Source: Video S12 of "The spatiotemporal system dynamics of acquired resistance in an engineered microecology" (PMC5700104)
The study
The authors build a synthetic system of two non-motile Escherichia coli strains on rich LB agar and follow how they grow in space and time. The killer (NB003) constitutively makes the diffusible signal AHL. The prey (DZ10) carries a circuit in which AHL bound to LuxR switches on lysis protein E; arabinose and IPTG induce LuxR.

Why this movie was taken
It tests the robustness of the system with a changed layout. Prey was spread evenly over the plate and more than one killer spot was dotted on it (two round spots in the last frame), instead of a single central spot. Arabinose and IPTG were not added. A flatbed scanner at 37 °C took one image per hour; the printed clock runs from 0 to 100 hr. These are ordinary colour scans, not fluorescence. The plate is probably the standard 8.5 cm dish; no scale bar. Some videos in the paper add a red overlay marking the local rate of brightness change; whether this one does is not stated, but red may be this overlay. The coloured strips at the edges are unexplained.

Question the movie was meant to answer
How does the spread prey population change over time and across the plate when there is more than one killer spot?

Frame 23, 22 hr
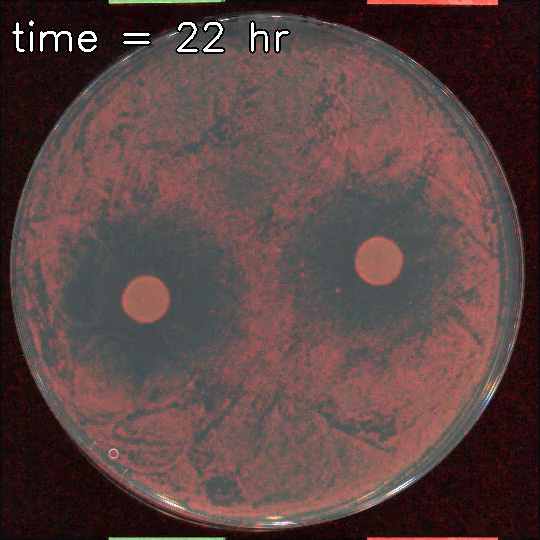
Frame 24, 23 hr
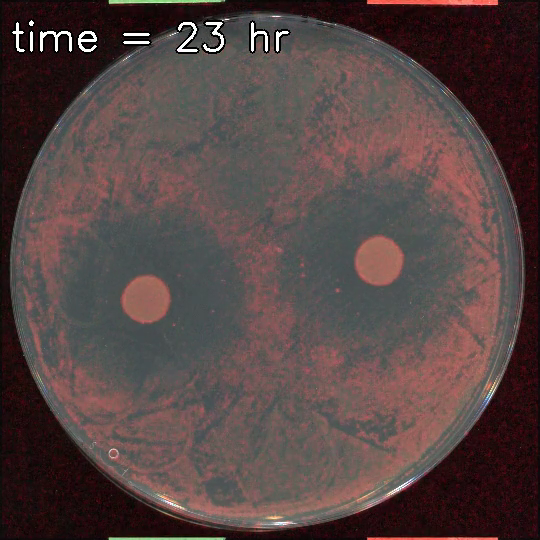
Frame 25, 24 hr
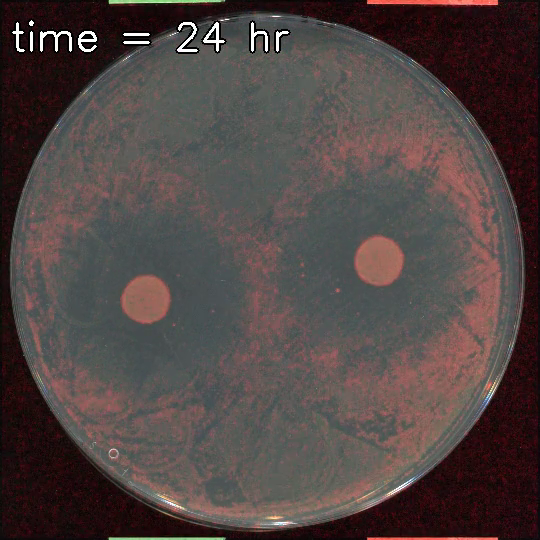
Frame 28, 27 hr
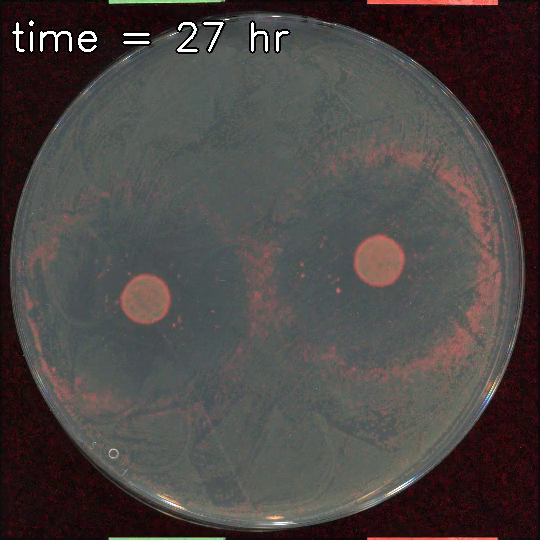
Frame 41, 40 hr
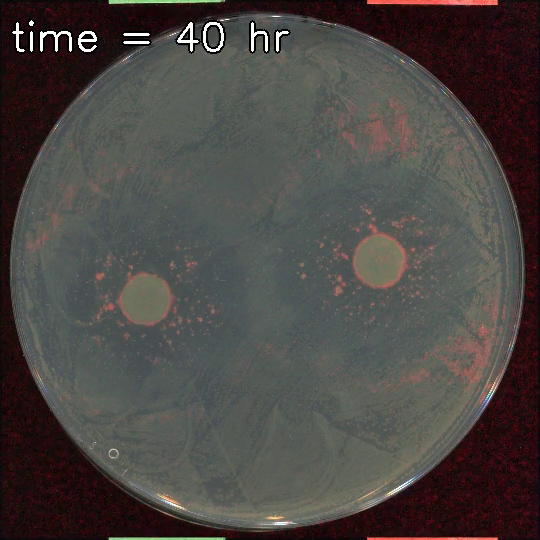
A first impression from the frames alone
A closed ring of change expands from one lawn site, partly toward the killers. A small, nearly closed ring appears above the midline near 31 hr and is clearly wider by 34 hr. By 37 hr part of it lies close to the right zone border. Its radius grows at very roughly 1 mm/hr by eye, assuming a standard dish. Non-motile E. coli colonies expand far more slowly, so this is a phase wave or a response to something diffusing, not cells advancing. A front driven only by AHL arriving from the killers should run away from them, yet part of this ring runs toward them. An origin inside the lawn suggests a local trigger, such as waste, a pH shift, released cell contents or the earliest starvation, that spreads or is passed from neighbour to neighbour.

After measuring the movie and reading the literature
Dimming wave starts in lawn between two killers
On one plate of bacteria carrying a self-destruct gene, a wave of dimming starts at a spot in the lawn about equally far from two killer colonies and moves outward at a few millimetres per hour; the paper already describes such waves, even on plates with no killer, but not where this one starts.

What is untested comes first: no stain shows lysis, no experiment shows cells triggering neighbours, and there is only one two-killer movie. What follows is a measured dimming front with an inferred cause.

The first reader saw a ring in the lawn above two killers that seemed to expand. The change is real: at 31 hr an arc of radius 3.3 mm stands far above random lawn sites (contrast 17.7 against at most 3.5). But the red ring is open at the top and does not grow. It keeps its radius until 33 hr while partial arcs at 6.3 mm hold until 34 hr. The authors' red layer is an absolute running median of four hourly differences, and a simulated front passed through it makes just such stationary rungs.

Underneath is one dimming front. The lawn loses 2-3 grey levels, first near 30 hr at the centre, then outward. Arrival follows distance from the origin (rho 0.89), not growth arrest (-0.02), though growth half-time keeps a moderate link (0.42). It runs about 2.8 mm/hr to the right and 6 mm/hr to the left; an inward limb of about 4 mm is weakly timed. The origin is 23.6 and 25.8 mm from the two killers.

Spreading dimming appears in 3 of 3 other opened movies with intact prey, with a clear ring in 2. Prey alone makes the ring, later and slower, and slowing as it goes. With one killer it starts 11.5 mm to one side. In 2 of 2 movies of prey with a broken lysis gene the dimming is not coherent, although its size overlaps with S12's; one shows a brightening ring instead. So a killer is not needed and a working circuit probably is. It is not sufficient: the paper lists no wave for one sensitive clone or on induced plates.

The best reading is a front of partial lysis in dense mature lawn. A relay and a graded clock remain close rivals. The clock has a precedent: a similar circuit in liquid lyses with density, without AHL, and glucose blocks it; these plates contain glucose.

The paper already reports this wave, with and without a killer, says it probably outruns AHL diffusion, and leaves its cause open. It gives no speeds, and says the two-killer wave began outside each dot, which our map does not show. What remains new is small: one ignition point between two killers on one plate, and a caution about reading the overlay.

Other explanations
(1) Graded clock (phase wave) without signalling, a variant of the best explanation: each site lyses after its own delay, for example as glucose runs out and plasmid copy and leaky E rise. For: a related E suicide circuit lyses at density without AHL, blocked by glucose (PMC2912849); these plates hold 0.2% glucose, a pZE-derived plasmid and chloramphenicol; t50 correlates with dimming time, 0.42 in S12 and 0.44 in S5; S5 slows outward. Against: arrest time and lawn level explain almost nothing in S12 (-0.02, -0.12). About 30%, inside the 65% above.
(2) AHL sweeping out from killers alone: against, off-side start in S4, no killer in S5, weak inward limb in S12. About 5%.
(3) Starvation, waste, pH or drying independent of the circuit: against, no coherent dimming in 2 of 2 E-disrupted movies. Weakened by the clones possibly differing elsewhere and by the faint dimming they do show. About 15%.
(4) Phage or contaminant: not tested; 1-6 mm/hr on a mature lawn is implausibly fast. About 2%.
(5) Overlay or scanner artefact: true for nested stationary red rings; false for the dimming, seen in S4's overlay-free half. About 3%. The remaining 10% is unassigned.

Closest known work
PMC5700104 (opened, source): the same wave, including without a killer. Left as new: origin, short inward limb and speeds for S12 only.
PMC2912849 (opened at passages, nearest other paper): E-lysis suicide circuit, density-dependent lysis without luxR/luxI or AHL, ascribed to plasmid amplification, abolished by glucose; liquid culture, no spatial wave.
PMC7781602 (abstract only): theory of diffusive relays giving fast waves; no lysis lawn.
PMC7372221 (abstract opening only): mass self-lysis of E. coli in warfare.
PMC4690605 (abstract opening only): T7 phage fronts on E. coli lawns.
PMC11197083 (abstract opening only): diffusion of quorum signals in agar.
Seven searches returned no other paper measuring this wave; they cover open titles and abstracts only.

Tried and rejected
Fitting the overlay as a linear function of brightness change (R2 0.70): uninformative, the overlay is an absolute median. First S12 map with wrong coordinates; redone in a check. Nested red rings as a wave train: rejected. Growth arrest as predictor in S12: rejected (-0.02), but growth half-time keeps 0.42. Separate front round each killer in S12: not seen. S6's red ring as killing: rejected, it brightens. Drop size as a separator of intact from E-disrupted prey: poor. One fixed wave speed: rejected.

